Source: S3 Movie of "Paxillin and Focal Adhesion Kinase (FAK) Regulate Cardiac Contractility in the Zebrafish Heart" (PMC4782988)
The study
The authors knock down genes for focal adhesion proteins in zebrafish embryos by injecting morpholino antisense oligonucleotides at the one-cell stage, then examine the heart and its function over the first days of development.

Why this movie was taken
It shows the heart of a living embryo at 72 hours post fertilization (hpf), co-injected with MO1-fak1a and MO1-fak1b, which target the translational start sites of the two zebrafish FAK genes (2.7 ng and 2.15 ng in the matching figure). Companion movies show a control-injected and a MO1-paxillin-injected embryo at the same age. Single panel, apparently plain transmitted light with no fluorescent marker; the paper says movies were recorded on a Leica DM IL LED microscope. The embryo medium contained phenylthiourea to delay pigmentation. No scale bar, clock or frame rate is given; the file has 597 frames, of which only about 262 are distinct, so many are repeats.

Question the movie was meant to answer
What do the heart and its surroundings look like at 72 hpf when both FAK genes are knocked down, and how, if at all, do the heart chambers move?

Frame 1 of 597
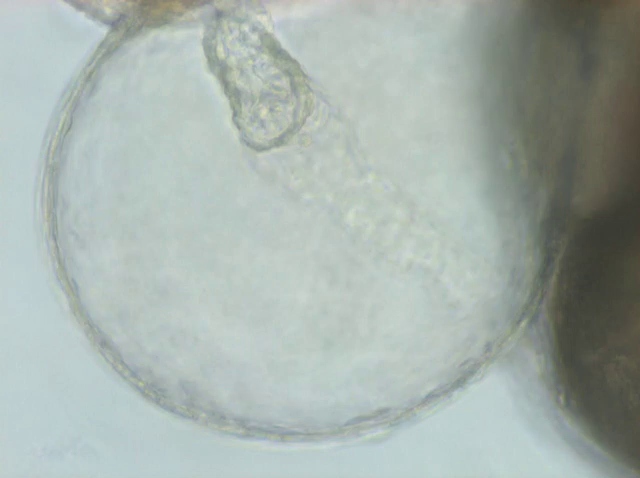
The heart of this 72 hpf embryo hangs as a stretched, almost straight tube inside a pericardial cavity hugely swollen with clear fluid, its thin wall ballooned out between the head and the dark yolk. The compact, thick-walled chamber at the head end is probably the ventricle; the pale, thin-walled strand running from it toward the yolk is probably the atrium and venous inflow, partly out of focus. Contrast comes only from tissue thickness and refraction.

In a normal embryo of this age, looping has set the two chambers nearly side by side. Blood enters the atrium from the yolk side, passes the atrioventricular canal and is ejected by the ventricle toward the gill arches, with atrium and ventricle contracting in sequence. FAK is a kinase at focal adhesions, where integrins couple the extracellular matrix to the actomyosin cytoskeleton, so knocking down both genes asks whether heart shape and contraction depend on that link.

Here looping looks incomplete, and no dense column of blood cells fills either chamber. The edema suggests failing circulation or fluid balance, but it could also help stretch the heart, and morpholino toxicity cannot be excluded from this embryo alone. Whether either chamber beats needs later frames.

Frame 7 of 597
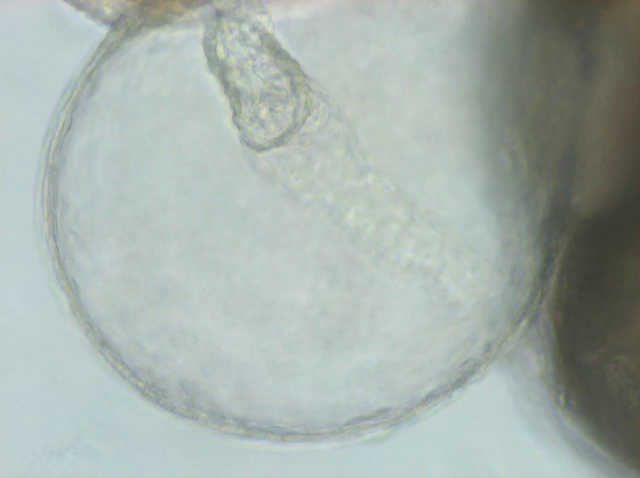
The heart cannot yet be judged still or beating, because these frames repeat one recorded moment: ventricle, atrial strand and pericardial wall are the same image throughout, apart from compression noise. The moment itself is informative. The ventricle is narrow and thick-walled, with a crowded, folded interior, while the pale atrial segment beside it is wide. That combination would fit a ventricle caught contracted next to a filling atrium, but a single state cannot separate active contraction from a chamber that is permanently collapsed.

Zebrafish hearts at 72 hpf normally beat close to three times per second (171 beats per minute in one wild-type series, PMC13262856), so one frozen moment says nothing about rhythm. If later images show the ventricle still while the atrium moves, the fault would lie in ventricular contraction or in conduction between the chambers, rather than in the pacemaker at the venous inflow. No blood cells can be made out in either chamber.

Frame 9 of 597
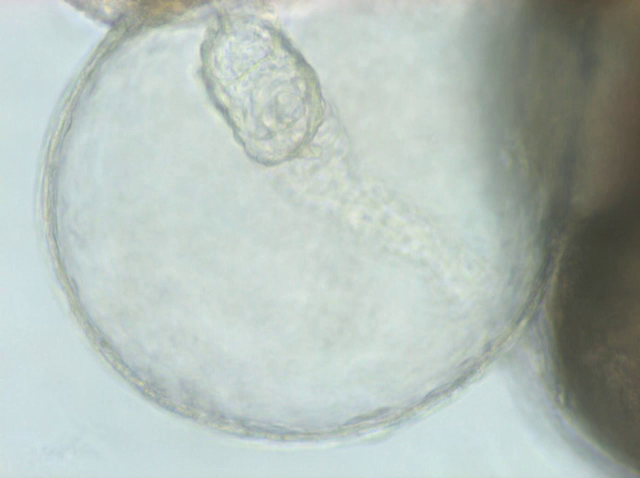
The heart is beating. The atrium empties as the ventricle fills: in one step between recorded images, the pale strand narrows along much of its length while the ventricle widens, lengthens slightly toward the yolk and shows a thinner wall around a larger lumen. This reciprocal change fits atrial systole pushing fluid through the atrioventricular canal into a relaxing ventricle. The step is large and the picture brightens with it, so intermediate states were probably not recorded and part of the apparent wall thinning may be exposure. The rounded outline now visible inside the ventricle may be endocardium or the canal region seen through the wall.

The thick-walled ventricle described earlier was therefore probably caught contracted, beside a distended atrium.

The atrium evidently can still contract despite the FAK knockdown and stretched heart. Ventricular widening alone could be passive, so active ventricular contraction needs a visible return to the narrow shape. No blood cells can be followed, so chamber movement does not yet establish effective forward flow.

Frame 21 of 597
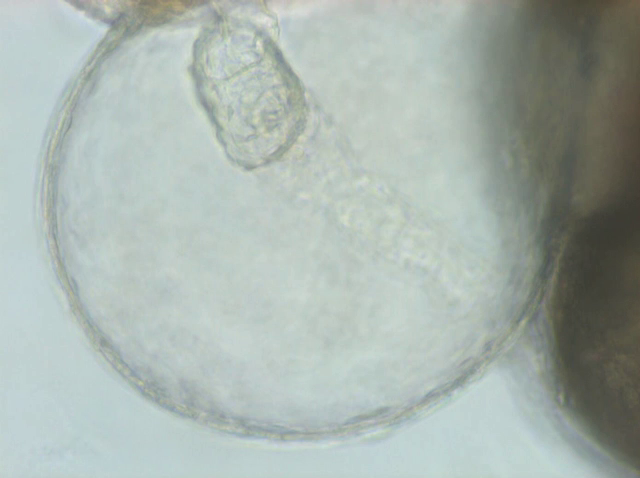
The ventricle appears to begin contracting as the atrium refills, opening the second half of the beat. The atrium relaxes first: its yolk-side strand broadens and its mottled wall spreads while the ventricle is still wide. By the end of the interval the ventricle has narrowed by only about 4% and shortened by about 2%, and the whole chamber has swung away from the atrium. Its wall looks thicker, especially on the side facing the atrium, as shortening cardiomyocytes would make it, but the whole picture darkens at the same step, so some of that thickening may be exposure. Tilt during the swing could also contribute.

The order, atrium then ventricle, suggests that excitation still crosses the atrioventricular canal after the FAK knockdown. The change is too small to show how much the stroke will eject, since it catches only the start of a contraction. No blood cells can be followed, leaving it open whether fluid will go to the outflow tract or back into the atrium.

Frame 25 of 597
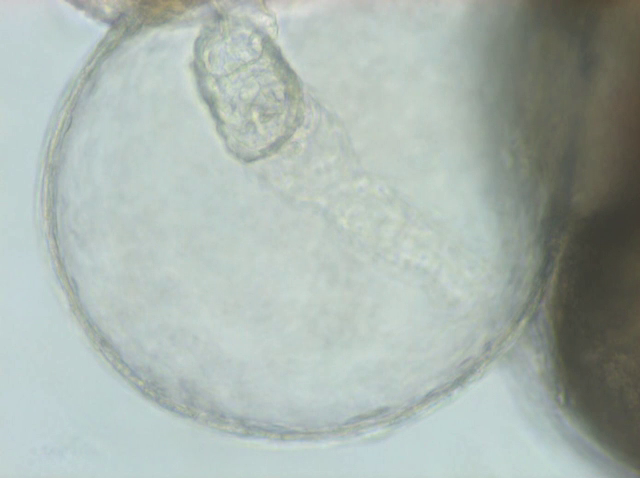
The ventricle goes further into contraction, and now it shortens: in one step, after several repeated frames, its atrial end pulls back about 5% of the chamber's length toward the outflow end, while the outflow half narrows by only about 3%. Contraction is thus stronger at the canal end so far. The wall stays thick, and the folds inside the lumen move closer together and rearrange, as expected if shortening cardiomyocytes crumple the inner lining. The lumen does not close.

At the same time, the part of the atrium next to the canal widens and its thin walls become distinct, while the mottled part nearer the yolk changes little. Filling from the venous side could do this, helped by the retreating ventricle pulling on the canal. Backflow through an incompetent canal would also distend this segment first, and a focus shift could sharpen its edges. Without blood cells to follow, the movie does not yet separate these.

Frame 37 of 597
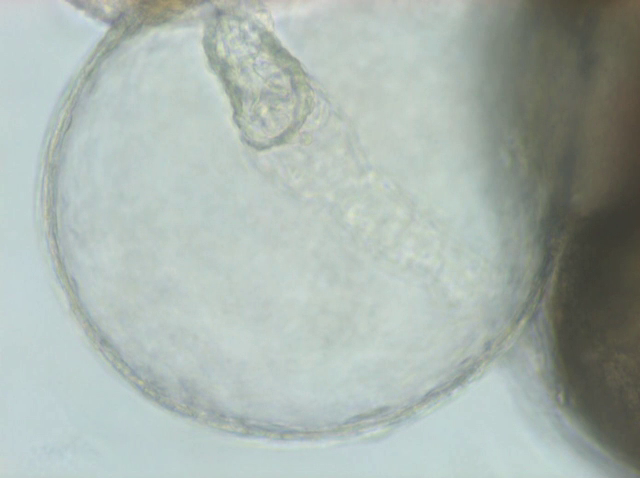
The ventricle completes its contraction and returns almost exactly to the shape it had in the first frame, which confirms that the opening image showed late systole. Its atrial end retreats further toward the outflow and swings toward the atrial side. The chamber is shortest before the last step; then its sides draw in, most clearly in the outflow half, where the outer wall thickens and becomes scalloped. Over this interval the outflow half narrows by about a fifth and the atrial half by less than a tenth. The inner outline near the outflow shrinks and breaks into folds, as expected if shortening cardiomyocytes crumple the endocardium around a shrinking lumen. The late outflow narrowing, with the atrial end already lengthening again, probably reflects contraction spreading away from the canal, though tilt could mimic it. A lumen remains visible at the atrial end.

The atrium keeps widening beside the canal, and late in the interval the segment farther toward the yolk broadens slightly too. Filling that extends along the chamber fits normal atrial relaxation, but backflow could spread the same way. Small rounded bulges beside the ventricle's atrial end, perhaps canal tissue, become clearer, but no valve closure can be seen.

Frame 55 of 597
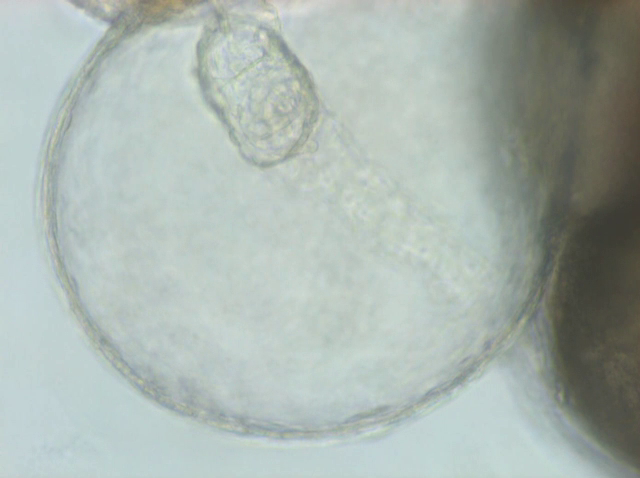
A second filling phase begins, so the heart is cycling, and the atrium's contraction now shows a direction. The atrial segment toward the yolk narrows first, while the part beside the canal is still wide. That canal segment then narrows as the yolk-side segment broadens again. This sequence fits excitation starting at the venous inflow, where the zebrafish pacemaker lies, and spreading to the canal, so the pacemaker and atrial conduction probably still work after FAK knockdown.

The ventricle relaxes over the same steps. Its atrial end moves back toward the yolk, its sides bow outward, and its scalloped wall smooths and thins around a reopening lumen. The outflow half regains more than half of its lost width while the canal segment is still fairly wide, and the rest as that segment empties. Wall recoil or the yolk-side atrial squeeze therefore probably starts the filling, and canal-side emptying completes it. The inner folds spread into a rounded whorl near the canal, probably endocardium stretched by inflow, although rotation could alter this view. The order favours forward filling here, but it does not exclude backflow during the preceding systole, and no blood cells can be followed.

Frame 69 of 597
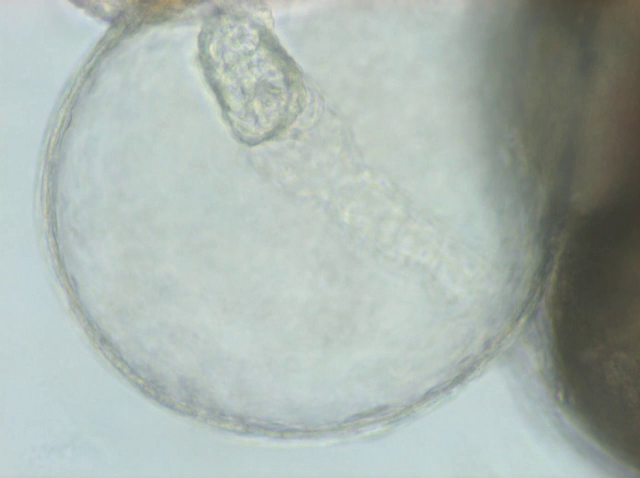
The ventricle contracts for a second time, repeating the earlier sequence, so the beat is regular in form. After a brief full, thin-walled pause, the wall at its atrial end thickens first, while the outflow half still holds a smooth, open lumen. The atrial end then retreats toward the outflow, and only in the last steps does the outflow half narrow and fill with crumpled folds, probably endocardium. This canal-to-outflow order supports the spread of contraction suggested in the first beat, although the chamber's swing still complicates the view. Shortening is clearer this time, but the lumen again stays partly open.

As the ventricle shortens, the atrial segment beside the canal widens, while the mottled segment beyond a waist changes less. This close coupling suggests traction from the retreating ventricle, backflow, or both. Rounded tissue at the canal, possibly valve-forming cushions, is uncovered, but no leaflets can be seen closing, so leakage remains possible.

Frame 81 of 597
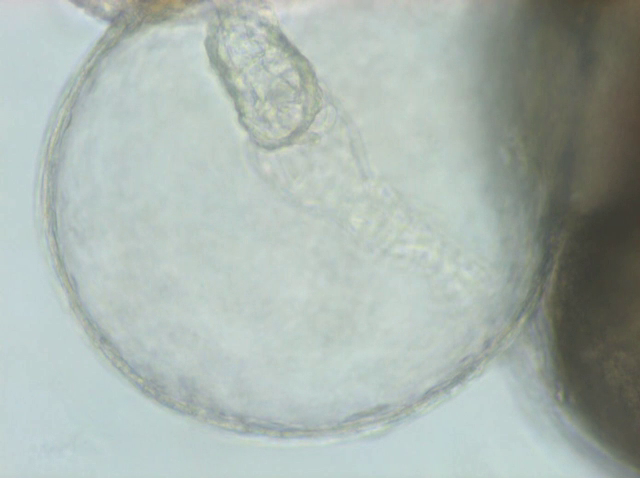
The heart passes from late ventricular systole into a third atrial contraction. The outflow half of the ventricle first narrows to a waist between thick walls, while the atrial end is already round and open. This supports contraction, and probably relaxation too, travelling from canal to outflow. The outflow half then widens again while the canal-side atrium is still full, so early reopening probably comes from relaxation and elastic recoil of the wall rather than atrial ejection, though the chamber's swing may contribute.

In one step, the yolk-side atrium narrows and its mottled wall bunches up, while the segment beside the canal bulges. Because the ventricle is now relaxing and not retreating, traction or systolic backflow explains this bulge poorly; atrial contraction pushing fluid toward the canal fits better. The atrial wave again starts at the inflow, as expected if the pacemaker still drives it. A clear, rounded bulge emerges beside the canal, possibly cushion tissue, but it shows no valve-like motion.

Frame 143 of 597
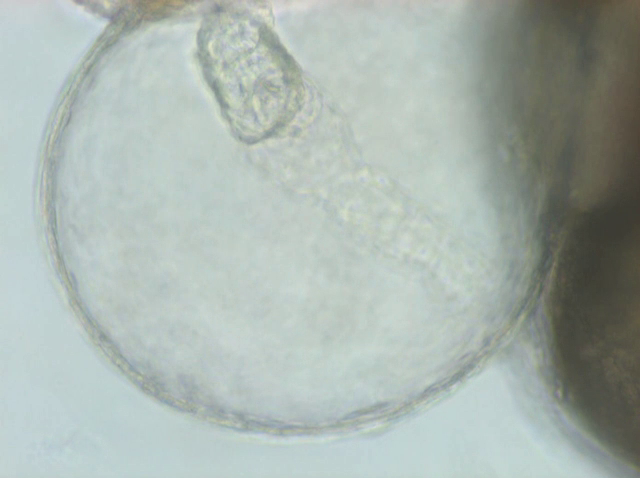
The heart keeps a steady beat without visible loss of strength: about 36 file frames after a mid-systolic state, the ventricle returns to nearly the same shape, with the same inner folds and the same canal-side outline. The unknown frame rate prevents conversion to beats per minute.

Within the cycle, the ventricle empties gradually but fills abruptly. Its length is least first, as the atrial end thickens and retreats, and its outflow half becomes narrowest only after that. In the first refill of this interval the widening takes two sampled steps; in the next, nearly all of it falls within one step as the atrium narrows, so recoil and atrial ejection cannot be separated there. The chamber then stays full for several steps. Conduction and relaxation therefore appear reproducible after FAK knockdown, while the lumen again does not close.

The rounded bodies beside the canal return to the same place each beat, which marks them as attached tissue rather than flowing blood cells. They may be cushions, as suggested earlier, but proepicardial cells on the outer surface are also possible: in other 72 hpf embryos, proepicardial clusters sit at the atrioventricular junction and bridge to the heart (PMC4048602). The pericardial swelling is unchanged.

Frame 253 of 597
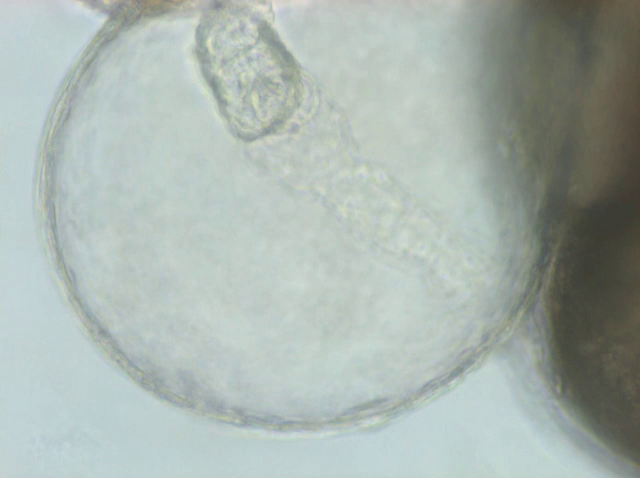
The heart holds its rhythm and form: after about three more beats, the ventricle again reaches a mid-systolic state with nearly the same shape, and one cycle still takes about 36 file frames. Neither chamber visibly weakens, dilates or skips a beat, so excitation and coupling look stable over this short interval despite the FAK knockdown.

The ventricle regains most of its width as the yolk-side atrium narrows, before the canal-side segment is fully squeezed. Relaxation and recoil therefore probably begin the filling, and the atrial wave completes it.

While the ventricle is full, a fine line spans its outflow half and a ring lies near the canal. The line shortens and fades as the wall contracts, and is almost lost when the outflow half is narrowest, as expected of endocardium stretched in diastole and crumpled in systole; it could also be the edge of a fold where the chamber narrows toward the outflow. The ring looks most open during atrial emptying and tighter afterward. It may be the canal opening seen through the wall, but folding or rotation could mimic this.

No blood cells can be followed and the edema persists, so regular beating still does not demonstrate effective circulation.

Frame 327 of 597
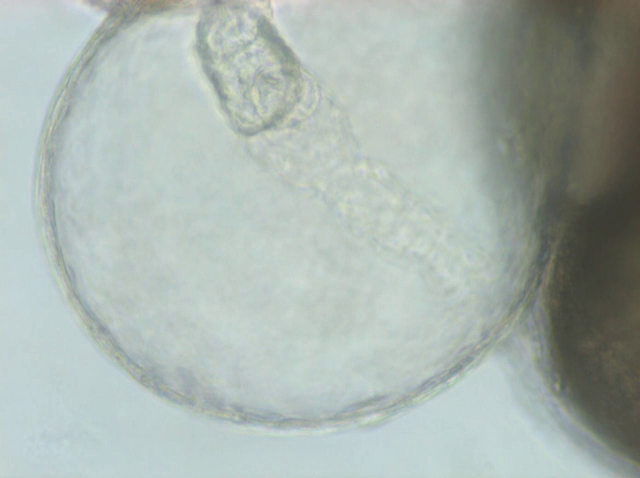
The heart keeps beating with an unchanged pattern. About two beats later the ventricle is again in mid-systole, slightly further contracted than before only because the cycle was caught a little later: the chamber is already at its shortest, while its outflow half has still to narrow fully. One cycle earlier its wall, inner folds and canal-side outline look nearly the same, so the period of about 36 file frames holds. The FAK-depleted myocardium shows no fatigue or progressive dilation over this short interval.

The canal-side atrium narrows last, as the ventricle reaches its fullest, longest shape, then widens sharply while the ventricle has only begun to shorten. Traction from the retreating ventricle is therefore probably a minor cause of that early widening; atrial relaxation, inflow from the already broad yolk-side segment, or backflow through the canal would fit better.

The small round body beside the canal rides with the ventricle every beat, confirming attachment but not its identity. The stretched heart and edema persist, and no blood cells can be followed.

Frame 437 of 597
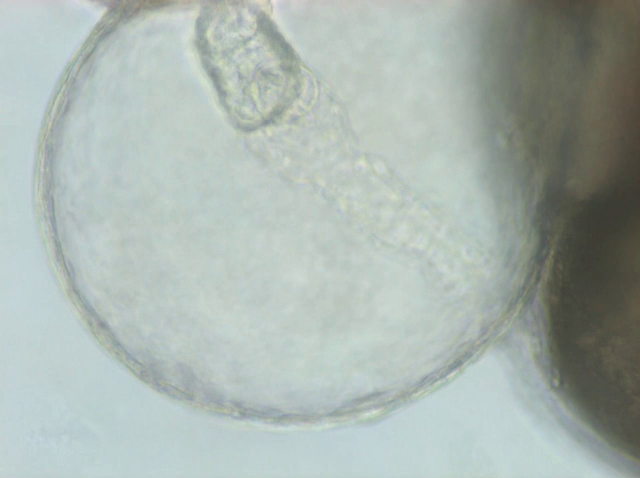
The heart keeps its rhythm with no visible decline: about three beats later, the ventricle is again partway into systole, and one cycle earlier its wall, inner folds and atrial outline match almost exactly. Contraction and chamber-to-chamber coupling therefore still look stable after the FAK knockdown, although the lumen never closes.

The canal tissue changes shape with each phase. A double-edged, crescent-shaped bulge stands out toward the atrium while the ventricle contracts, flattens as the atrium empties and the ventricle fills, then re-forms at the next systole. Ventricular pressure on soft cushions could produce this, but the shortening ventricle may simply fold the canal wall, and no leaflet closure is visible. The ring inside the ventricle is again broad during atrial emptying and small once the canal-side atrium has narrowed, supporting a canal opening or a regularly folding endocardium.

The stretched heart and pericardial edema persist, and no blood cells can be followed, so forward flow remains unproven.

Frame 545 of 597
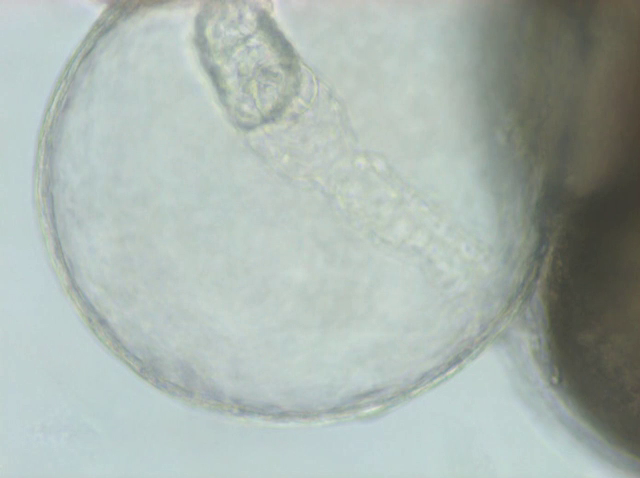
The heart ends this stretch as it began: three beats later the ventricle is partway into systole, with nearly the same wall thickness, folds and atrial outline as at frame 437. The cycle still takes about 36 file frames, so pacing, conduction and contraction remain stable in this FAK-knockdown heart over the recorded interval.

The canal-side crescent begins to re-form while the ventricle is still nearly full, just as the adjoining atrial segment widens, and it stays prominent into late systole. Folding by the shortening ventricle, suggested earlier, therefore probably does not explain its first appearance alone; atrial relaxation or early ventricular pressure on soft canal tissue could contribute, though rotation may expose it too.

The lasting abnormality is in form: the heart stays stretched and poorly looped within an unchanged edema. The ventricular lumen still stays partly open at its narrowest, but the movie alone does not show that this is a defect. A regular beat can evidently coexist with the malformation, but without trackable blood cells, neither forward output nor backflow can be judged.

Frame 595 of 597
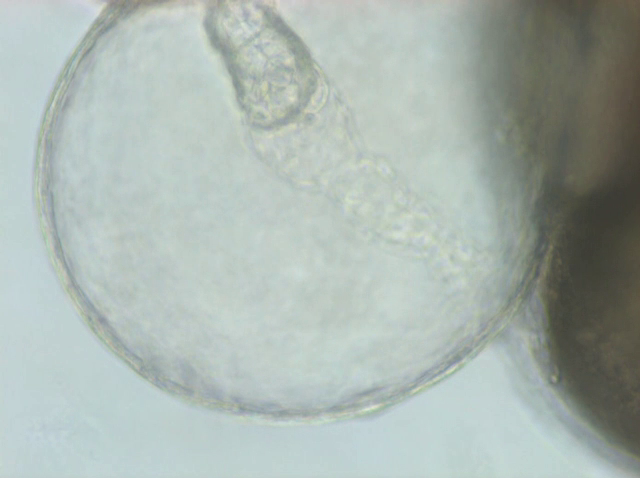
The heart completes one more beat and enters the next, with the new atrial contraction starting just after the ventricle's outflow half has passed its narrowest point. The ventricle is still narrow, waisted and folded inside, though its atrial end is already lengthening again, when the atrial wall nearest the yolk begins to draw in and bunch up. The canal-side atrial segment stays wide. Over the preceding cycle, narrowing passes from yolk-side to canal-side atrium, then to the ventricle's atrial end and last to its outflow half. Each wave thus takes most of a cycle to cross the heart, so one wave leaves at the outflow as the next sets out from the inflow. The stretched shape or slow conduction could contribute, but this embryo alone cannot show whether the delay is abnormal.

The period remains about 36 file frames. This FAK-knockdown heart therefore keeps an inflow-driven, sequential beat, with both chambers contracting, inside a persistent edema. What is visibly abnormal is the looping and the swelling; ventricular emptying is partial, but whether it is less than normal is not shown, and without trackable blood cells output remains unknown.

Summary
This 72 hpf heart keeps a regular two-chamber beat while hanging stretched and poorly looped in a hugely swollen pericardium. Each contraction starts in the atrium near the yolk, passes to its canal-side segment, then to the ventricle's atrial end and last to its outflow half. Frames 1–8 are one repeated image of late systole. Frames 9–21 first show the atrium narrowing as the ventricle fills, then the start of the reverse. The ventricle empties stepwise and reaches a folded, narrow state (frame 37), but its lumen never visibly closes. At most, its outflow half narrows by about 28%, while its atrial half narrows by about 13% and its length falls by about 14%. It refills abruptly (frames 42–51): most width returns while the canal-side atrium is still fairly wide, and canal-side emptying completes it.

The ventricular wall repeats this slow shift and sudden return about 15 times, every 36–37 file frames in both chambers, with no skipped beat. The range of ventricular width and length is the same early and late in the movie. The steady baseline drift is whole-embryo movement, since the sac wall and yolk move together, and the sac's radius stays constant within about 2%. Without a frame rate, none of this converts to seconds or beats per minute.

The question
The movie answers partly. In this embryo, injected against both FAK genes, the pericardium is severely edematous, and the heart is stretched with incomplete looping (frames 1–595). Both chambers contract, atrium before ventricle (frames 9–37, 55–69), and the rhythm persists to the end. Pacemaking, conduction and contraction are therefore present, though not shown to be normal. In the companion control, the heart is compact, with overlapping chambers in a narrow pericardial space, and dark blood cells are plainly visible inside it. Their absence from view here suggests that few cells pass through this heart, but focus and view also differ. The control's overlapping chambers do not allow a fair comparison of emptying or conduction delay. Its cycle takes about 31 file frames and the paxillin-knockdown heart's about 44, against 36–37 here, which compares rates only if all files share a frame rate. Output and backflow remain unknown. One embryo per condition cannot establish that FAK loss caused these defects rather than edema or morpholino toxicity.

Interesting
1. The yolk-side atrium starts its next contraction just as the ventricle's outflow half passes its narrowest point (frames 79–81, 594–595), so one wave takes most of a cycle to cross the heart. Conduction may be slow, or the stretched path long. The timing recurs from beat to beat, but its abnormality is not shown. Optical mapping or calcium imaging in controls and mutants, with timed frames, would test this.

2. The inner lining appears to crumple inside the thick ventricular wall each systole, and the lumen stays partly open (frames 25–69). Retained matrix may separate endocardium from myocardium, or this may be ordinary folding. Confidence is low. Endocardial and myocardial reporters with light-sheet imaging, plus hyaluronan staining, would distinguish them.

3. A crescent at the canal bulges toward the atrium as the ventricle contracts and flattens during filling (frames 327, 437, 545), reappearing while the ventricle is still nearly full (frame 535). It could be an immature cushion under pressure, folded canal wall or attached proepicardial cells, which in other 72 hpf embryos cluster at the atrioventricular junction (PMC4048602). The recurrence is reliable, the identity is not. An endocardial reporter, tcf21 labelling and tracked blood cells or injected beads would identify the tissue and reveal any leakage.

